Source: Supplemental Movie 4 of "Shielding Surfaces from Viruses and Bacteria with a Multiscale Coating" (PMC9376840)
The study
The authors spray steel with a water-repellent coating (a PU-PMMA polymer layer topped with fluorinated silica nanoparticles) and study how bacteria in liquid interact with bare, coated and damaged surfaces.

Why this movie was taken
It is part of a test of small coating defects. Coating was removed from a small area, exposing the steel, and a droplet of GFP-expressing E. coli JM109 was placed over the defect and the surrounding intact coating. The coating-defect border was imaged live by confocal microscopy. Green is bacterial GFP. Magenta is probably the 488 nm reflection signal from the surface; the paper describes purple as a false colour for the substrate in a related movie, but does not define it here. Two focal planes were filmed (Movies 4 and 5); by the text this should be plane 1, the higher one, though the frames do not confirm it. Single panel; printed clock 0 to 77 min; scale bar 20 µm.

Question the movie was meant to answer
How are bacteria distributed and how do they move on either side of the coating-defect border over time?

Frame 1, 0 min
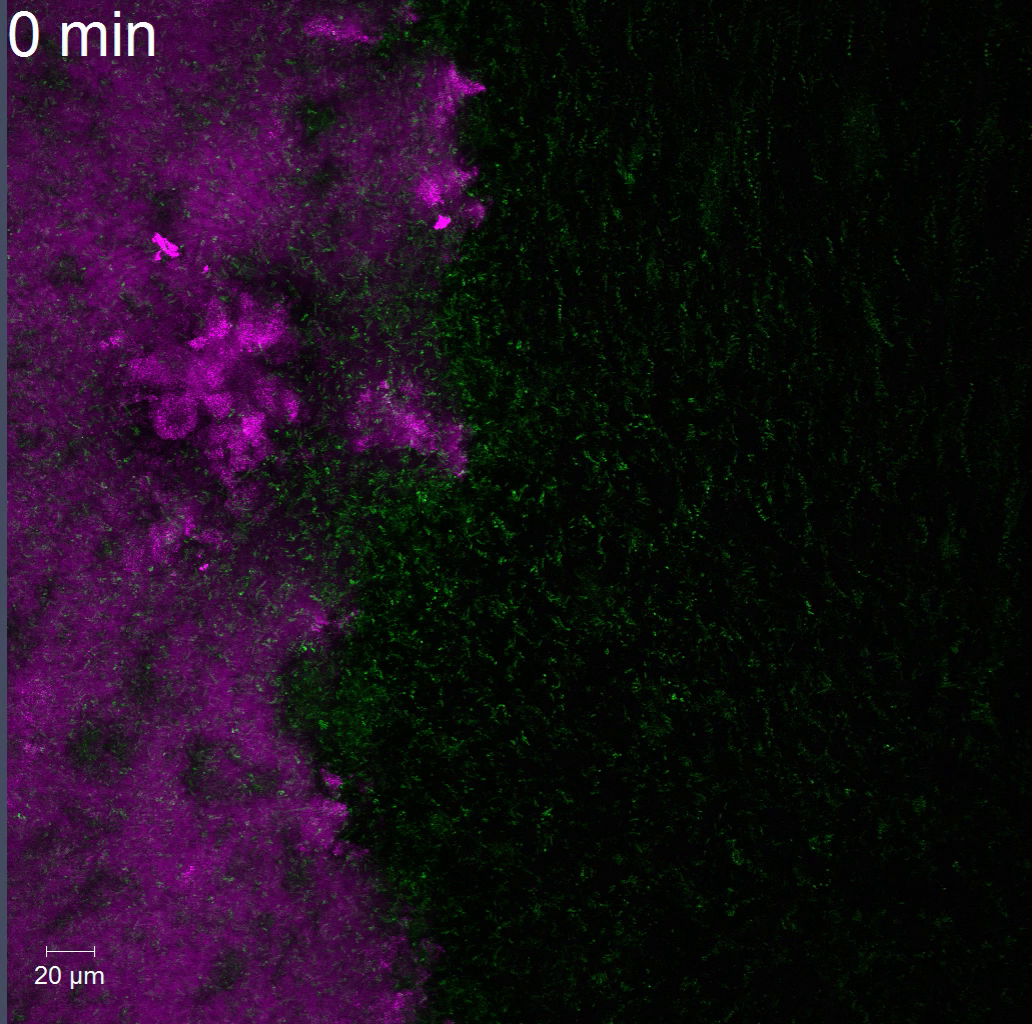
GFP-expressing E. coli, rods about 2 µm long, are suspended in a droplet that spans two surfaces. On intact coating, the rough fluorinated silica normally holds a thin air layer, so liquid and cells touch little solid. Where the coating was removed, liquid can wet the steel and cells can reach it by drift, settling or swimming, then attach. The movie tests whether cells on the two sides of this border differ in number, movement and retention.

At the start, bacteria are already abundant on both sides. They are densest in a band straddling the broken edge, lying over the rim of the coating as much as in its recesses. Farther over the coating, marked by the probable reflection signal, short rods remain common; farther into the defect they thin out, and GFP falls to about a third of its level beside the edge. Cells therefore lie close to the coating or the liquid-air interface above it, which does not show attachment. The steel gives no reflection, probably because it lies below this plane, so many cells over it are probably suspended. Farther into the defect, many cells leave dotted trails roughly parallel to the border, as expected if they move while being scanned. Their shared direction suggests liquid drift more than independent swimming, especially as JM109 was used as a poorly motile control elsewhere (PMC8755817). One frame cannot separate retention at the edge from uneven focus.

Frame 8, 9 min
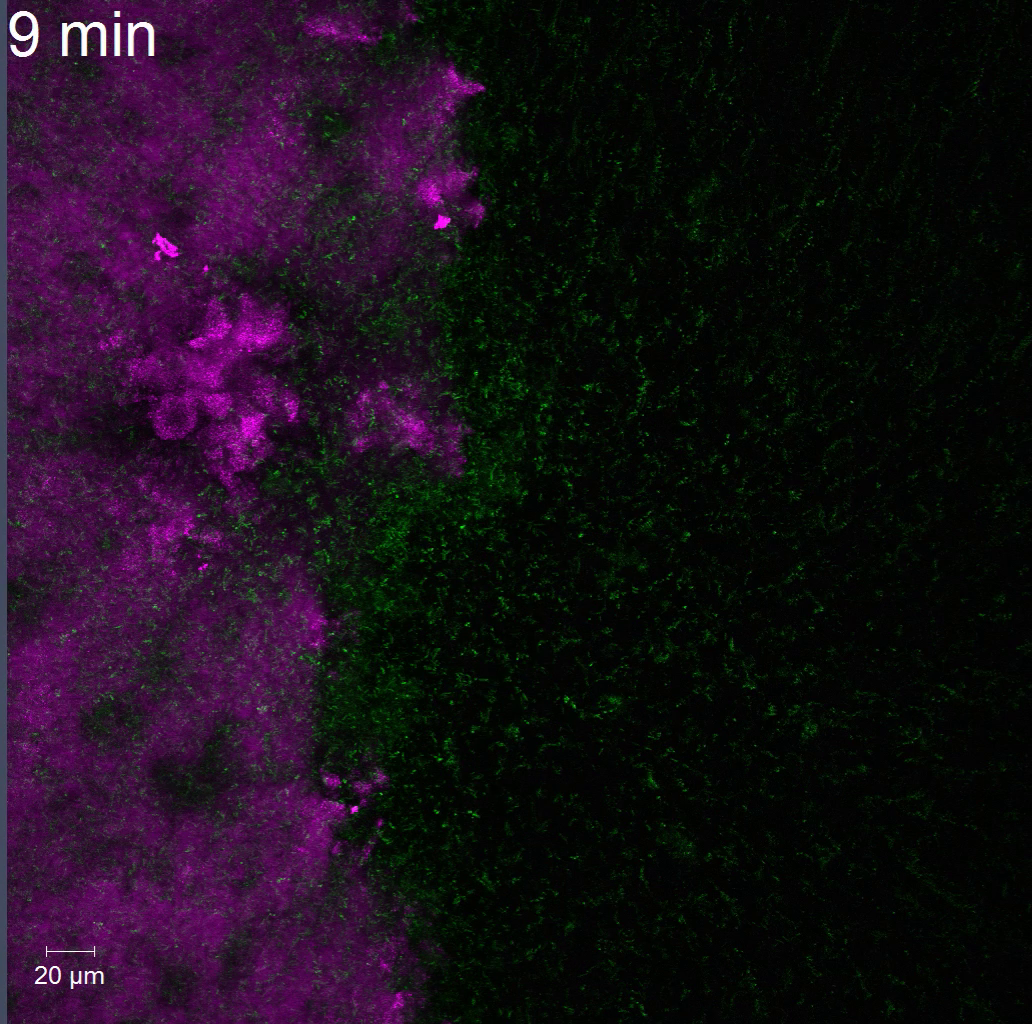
The bacteria over the defect are being carried by liquid that changes heading every few minutes. Their dotted trails run parallel to the border at 0 min and nearly perpendicular to it by 2 min. At 5 min they draw together with distance from the edge, tilting opposite ways in the upper and lower parts of the defect; at 7 min they are nearly perpendicular again, and by 9 min they are short and mixed. Swimmers steering independently would not turn together, and a fixed scan axis cannot explain the change, so this strengthens the drift reading. Evaporation or convection in the droplet could drive it.

Beside the broken edge, cells remain dense and mostly appear as short rods, so they move less during each scan. Slower liquid near the edge, or brief contact with it, could hold them there; the frames do not show individual cells attaching, and no clear build-up has occurred.

The reflecting boundary creeps about 13 µm into the lower recess, most of it by 7 min, while landmarks elsewhere stay put. Rods remain visible over the newly reflecting strip, so the layer probably spreads beneath them rather than pushing them out. This could be a shifting liquid–air interface or a relaxing coating flap, though a small change in focal height remains possible.

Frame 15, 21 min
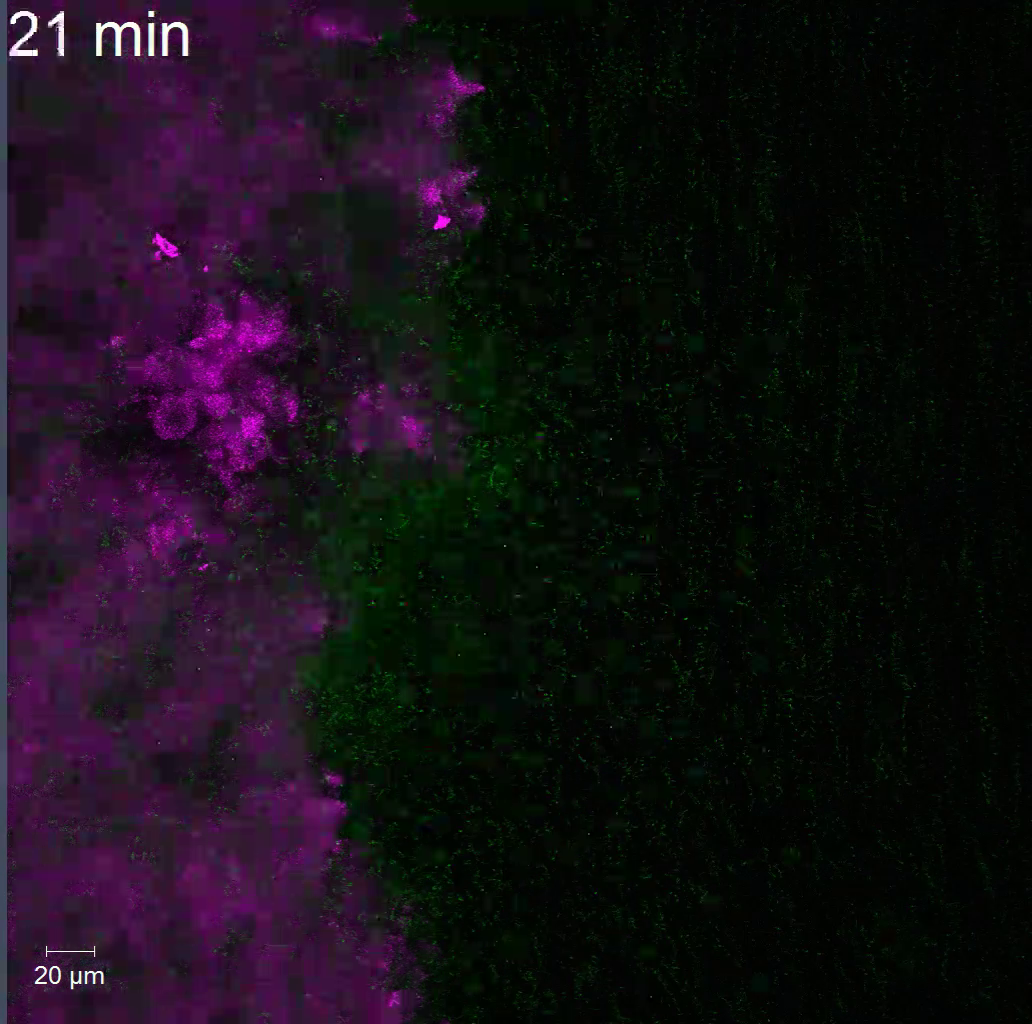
Liquid over the defect still carries the bacteria, and by 12 min its direction has changed again: the cells' dotted trails lie parallel to the border once more, as at 0 min. That fits drift better than independent swimming, probably from slow circulation in the droplet, although scanning still favours trails along this axis. How long the heading lasts is unknown. From 14 to 21 min the very same trails stay in place over the far defect, which moving cells could not do; video compression is repeating the 12 min image there, so these frames say almost nothing new about flow.

Bacteria remain concentrated beside and over the broken edge and sparser beyond it. The pattern has outlasted several changes in drift up to 12 min, so shelter by the edge or repeated brief contact is plausible, but no growing cluster is visible. The lower reflecting boundary holds roughly steady where the image is renewed, so its earlier advance has probably stopped.

Over the coating, individual rods become hard to resolve, but compression smears weak signal there, so this cannot be read as cells leaving or dying.

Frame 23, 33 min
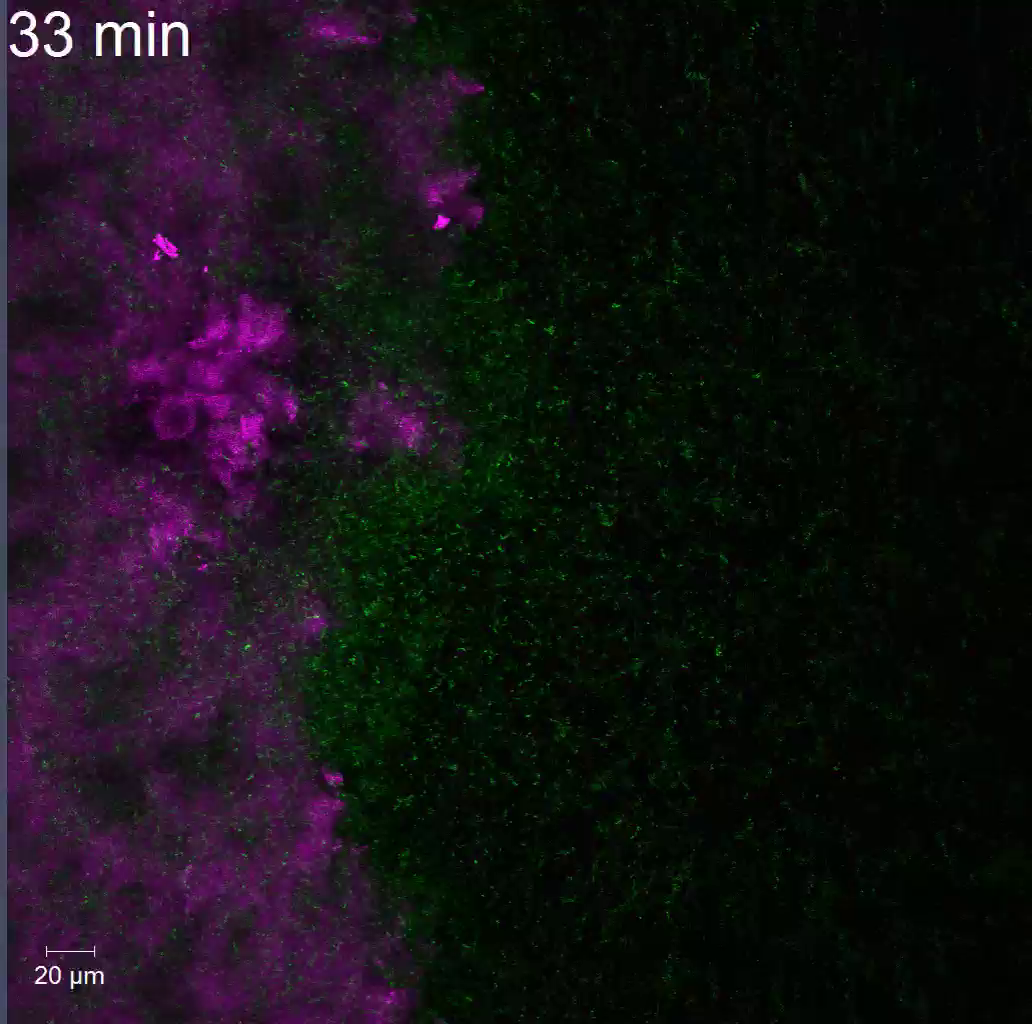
The liquid carrying the bacteria over the defect has turned again and then probably slowed. The border-parallel trails still displayed to 28 min repeat the 12 min image, so the time of the turn is unknown. At 30 min, the next fresh view, trails run obliquely away from the edge, steeper to the border lower in the defect. By 33 min they are largely replaced by short rods in mixed orientations, with a few trails remaining far out. As the shared drift weakens, Brownian motion, or weak swimming, could contribute more to the cells' movement; single frames cannot separate these.

Bacteria still form a gradient, densest at the edge and thinning outward. The image renewed at 30 min shows GFP beside the edge about a quarter brighter than at 12 min. Because most of the defect was not redrawn in between, the rise may have built up over some 18 min and is not a sudden event; concentration by evaporation, transport, growth or detection could each contribute, and it does not prove attachment.

Over the coating, scattered rods are resolvable again, including around the strongly reflecting aggregate, so their apparent loss at 21 min was indeed compression. The coating edge holds its position, and no compact cell cluster has formed on either side.

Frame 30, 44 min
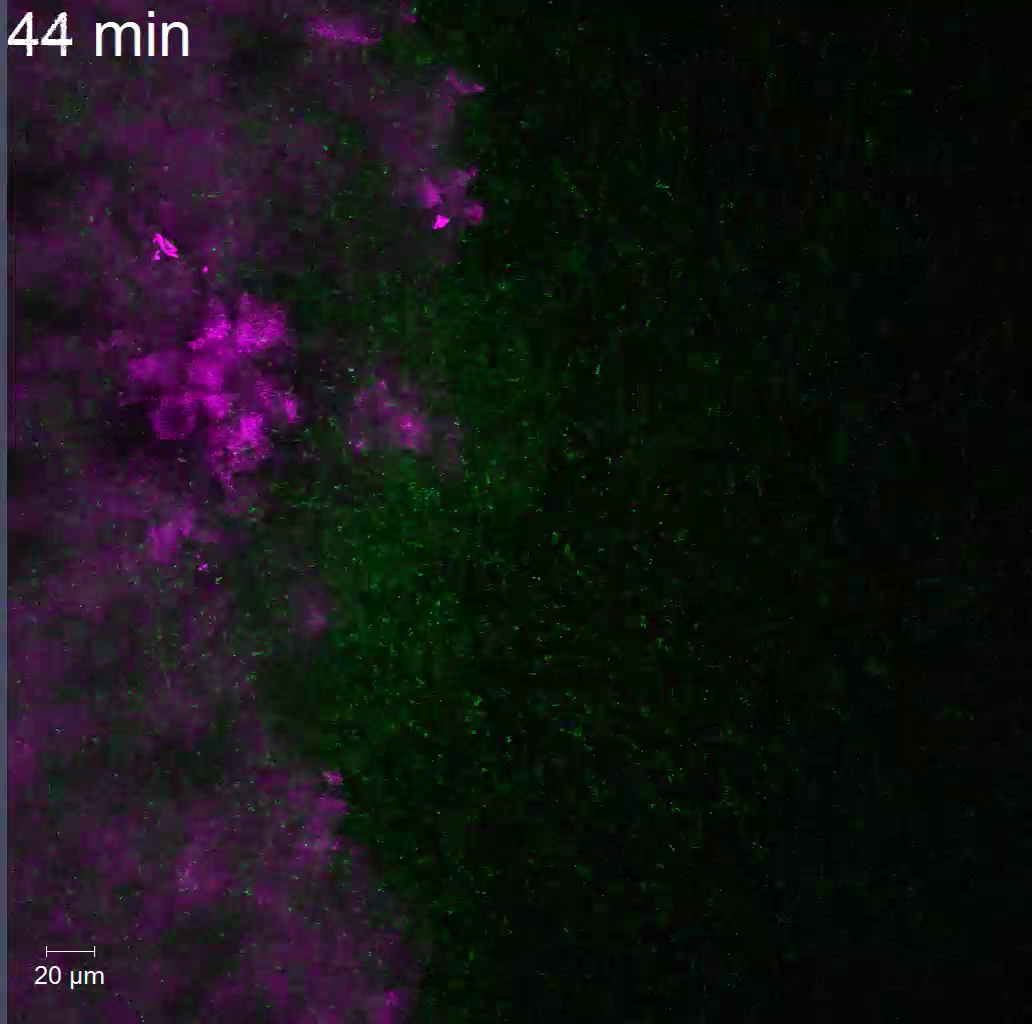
The edge of the reflecting layer at the lower recess has pulled back, undoing the advance seen by 9 min. Between 35 and 37 min, in a single step of the movie, it retreats by about 17 µm, ending some 8 µm farther into the coating than at 0 min, and then holds near there through 44 min while the fragments bordering the recess stay put. A local, abrupt, reversible change fits a shifting liquid–air interface, perhaps as trapped gas shrinks and liquid re-enters. In another movie of the study, a side view, a reflecting surface above the rough layer drops into a pit and bacterial signal appears there, so such jumps are plausible. The retreat weakens the earlier idea of a flap relaxing one way, though a flexing flap or local focus change remains possible.

The vacated pocket holds GFP haze nearly as bright as the liquid beside it but few distinct rods, so bacteria have not visibly crowded into it. Elsewhere, cells remain densest beside the edge and thin outward. At 37 min, a freshly drawn frame, dotted trails again run roughly parallel to the border in the upper part of the defect, so shared drift has not stopped. From 40 min much of the distant image is carried over, so the scarcity of trails and cells there shows neither slowing nor loss.

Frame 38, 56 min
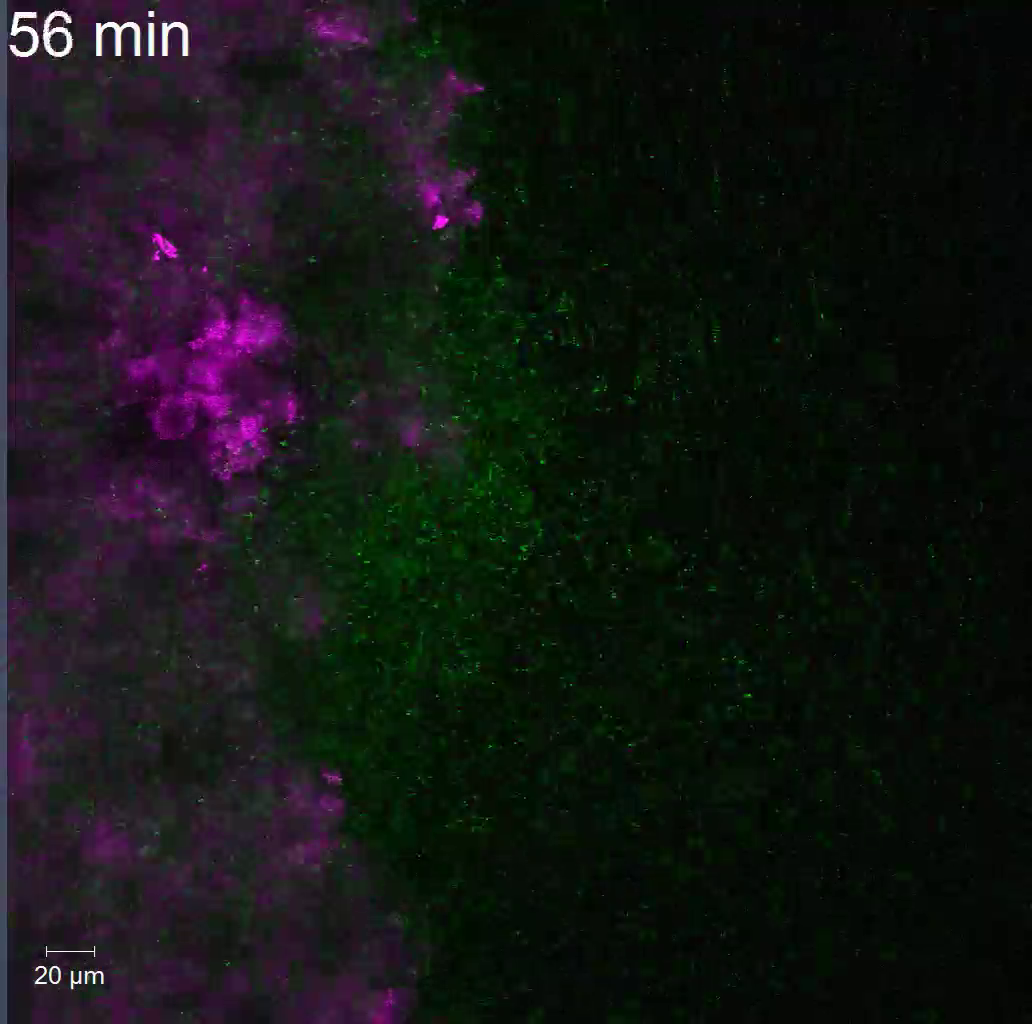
The liquid or air layer at the coating is probably still changing. Between 44 and 56 min the diffuse reflection fades patchily, above the lower recess and over the reflective patch near the broken edge, which loses about a third of its signal in steps at 47–49 min and again after 51 min. The large aggregate and the small bright fragments stay bright and in place, so a uniform loss of signal is unlikely at this plane. Trapped air giving way to liquid would weaken reflection this way; on other superhydrophobic surfaces, loss of the air film darkens them (PMC11780736). The cause is not settled, because an interface moving out of this plane or a focal shift would do the same, and reflection from bare steel also fades by half over this hour in the companion plane (Movie 5), where trapped air is not expected.

The bacteria do not visibly crowd into the dimmed areas, which hold haze and scattered rods. They remain densest beside the edge, with no compact cluster or growing attached layer. GFP there has nonetheless crept up to about twice its 0 min level while the aggregate's reflection stayed constant, so the signal from bacteria is rising even though smearing hides single cells. Distant trails remain sparse and mostly carried over between frames, so they do not show a change in drift.

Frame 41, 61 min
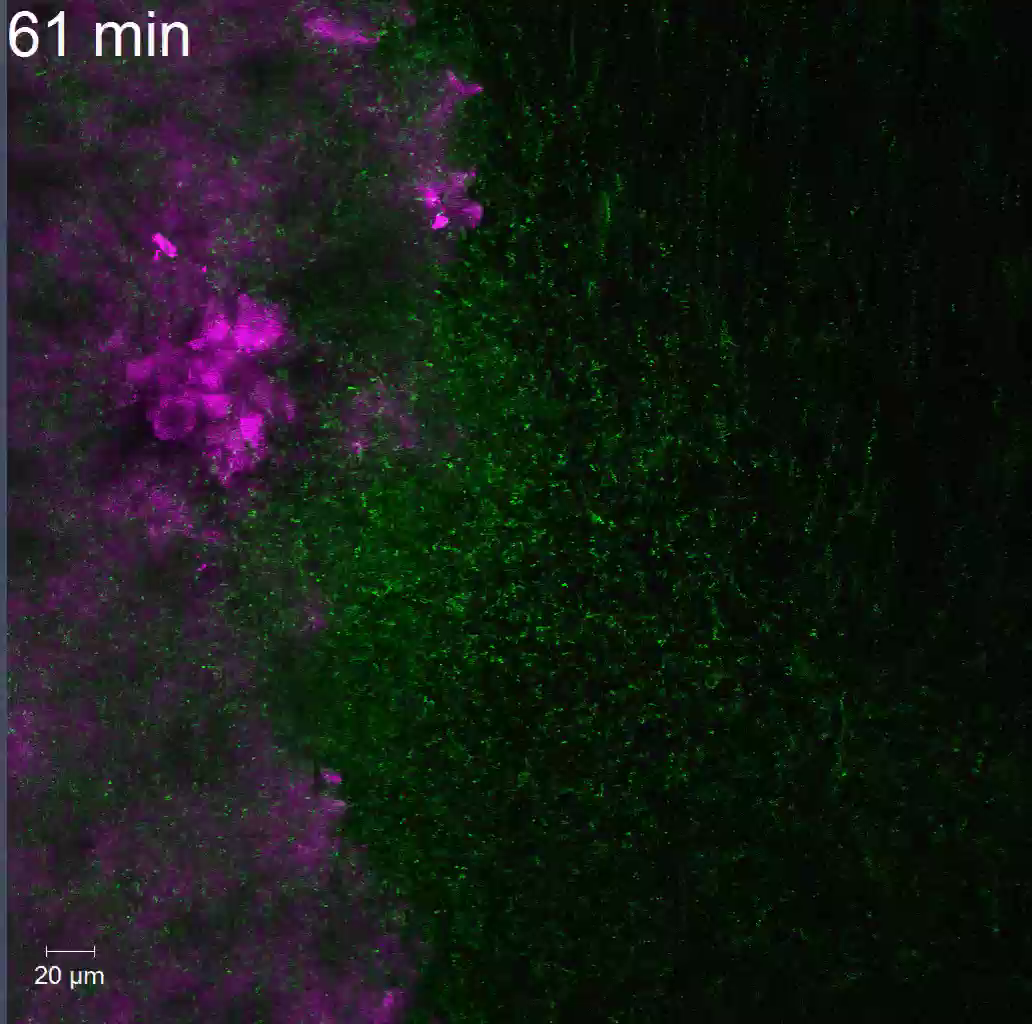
The bacteria farther into the defect are again seen drifting along the border. By 61 min, in the first fully redrawn frame for some time, their dotted trails run parallel to it, most clearly in the upper part of the defect. Beside the broken edge and lower down, cells still appear mainly as short rods and dashes. This contrast suggests slower liquid near the coating, as expected from drag at a boundary, with brief contacts possibly slowing cells too.

GFP rises on both sides after 58 min: beside the edge and far out in the defect it is nearly 30% above its 56 min level, and about two and a half times its 0 min level. The jump partly reflects the redrawn image, but smearing alone should not lower average signal this much, so the rise is probably real and built up over earlier, poorly drawn frames. Growth, evaporation concentrating the droplet and drift into this plane are all possible; reflection also brightens somewhat, so a change in focus or detection may add to it. Cells remain densest at the edge, without a compact cluster.

Rods are resolvable again in the strip between the aggregate and the edge, where they were already visible at 0 min, so liquid probably covered it all along. Diffuse reflection elsewhere over the coating partly recovers, so some of the fading I linked to air loss at 56 min was probably compression.

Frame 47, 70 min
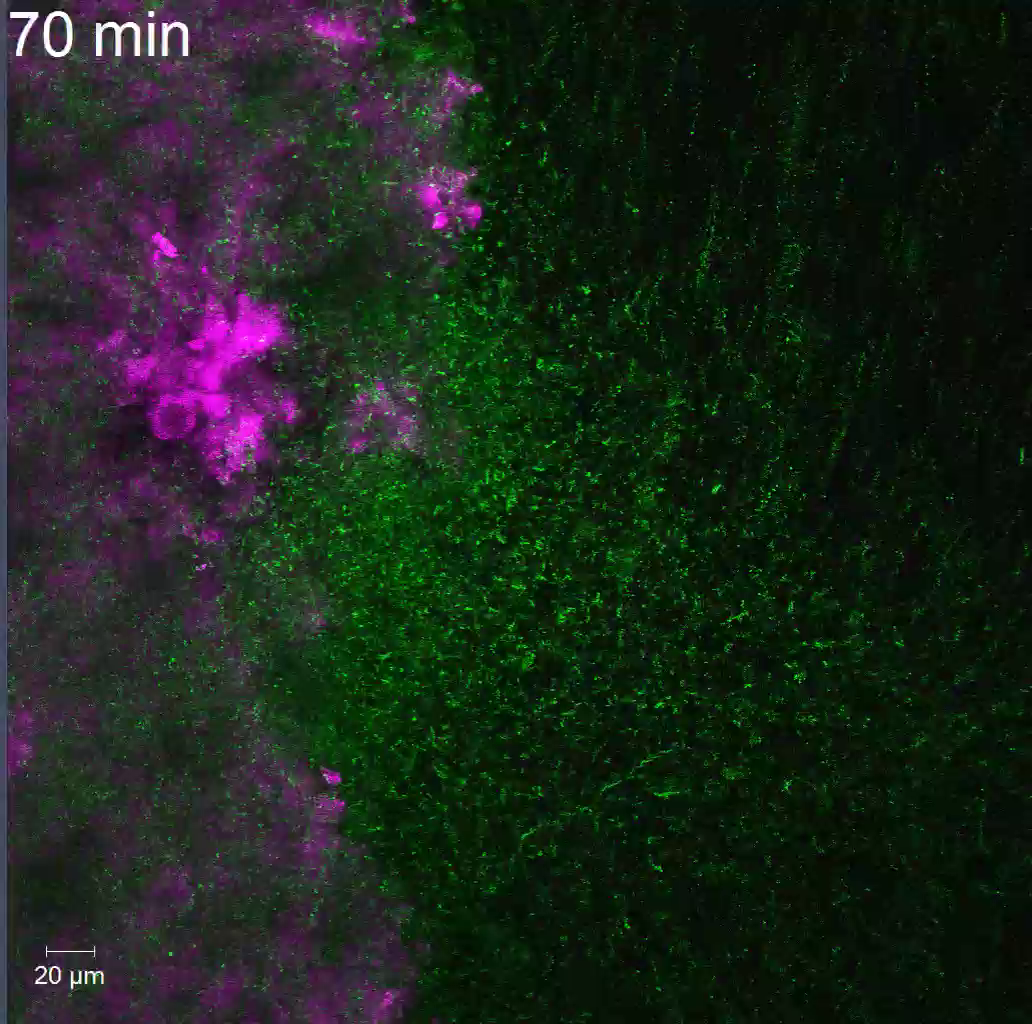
The liquid over the defect reorganises its flow and carries the bacteria with it. Their trails stay parallel to the border in the upper part of the defect at 63 and 65 min, with oblique ones appearing lower down by 65 min. At 68 min they fan out from the edge region, tilting opposite ways in the upper and lower parts, and by 70 min the upper trails are nearly border-parallel again. Such a spatially ordered fan fits liquid spreading from, or converging on, the edge better than independent swimming; trails alone do not show which way. Its tilts are the mirror image of those at 5 min.

Cells near the edge still appear mainly as short rods, now brighter and over a wider zone. GFP there rises by about a third in nine minutes, faster than growth would readily explain, and the aggregate's reflection brightens too, so drift of cells into this plane, evaporation, or a change in focus or detection probably contributes.

From 65 min, rods show up again over the reflective patch between aggregate and edge, the aggregate's lower tip and the upper edge fragment. Cells lay over the patch at 0 min as well, before smearing hid them, so this is not a first invasion; by 70 min they are somewhat denser there than at the start. Bacteria are at or just above these pieces, attachment remains unproven, and no compact cluster has formed.

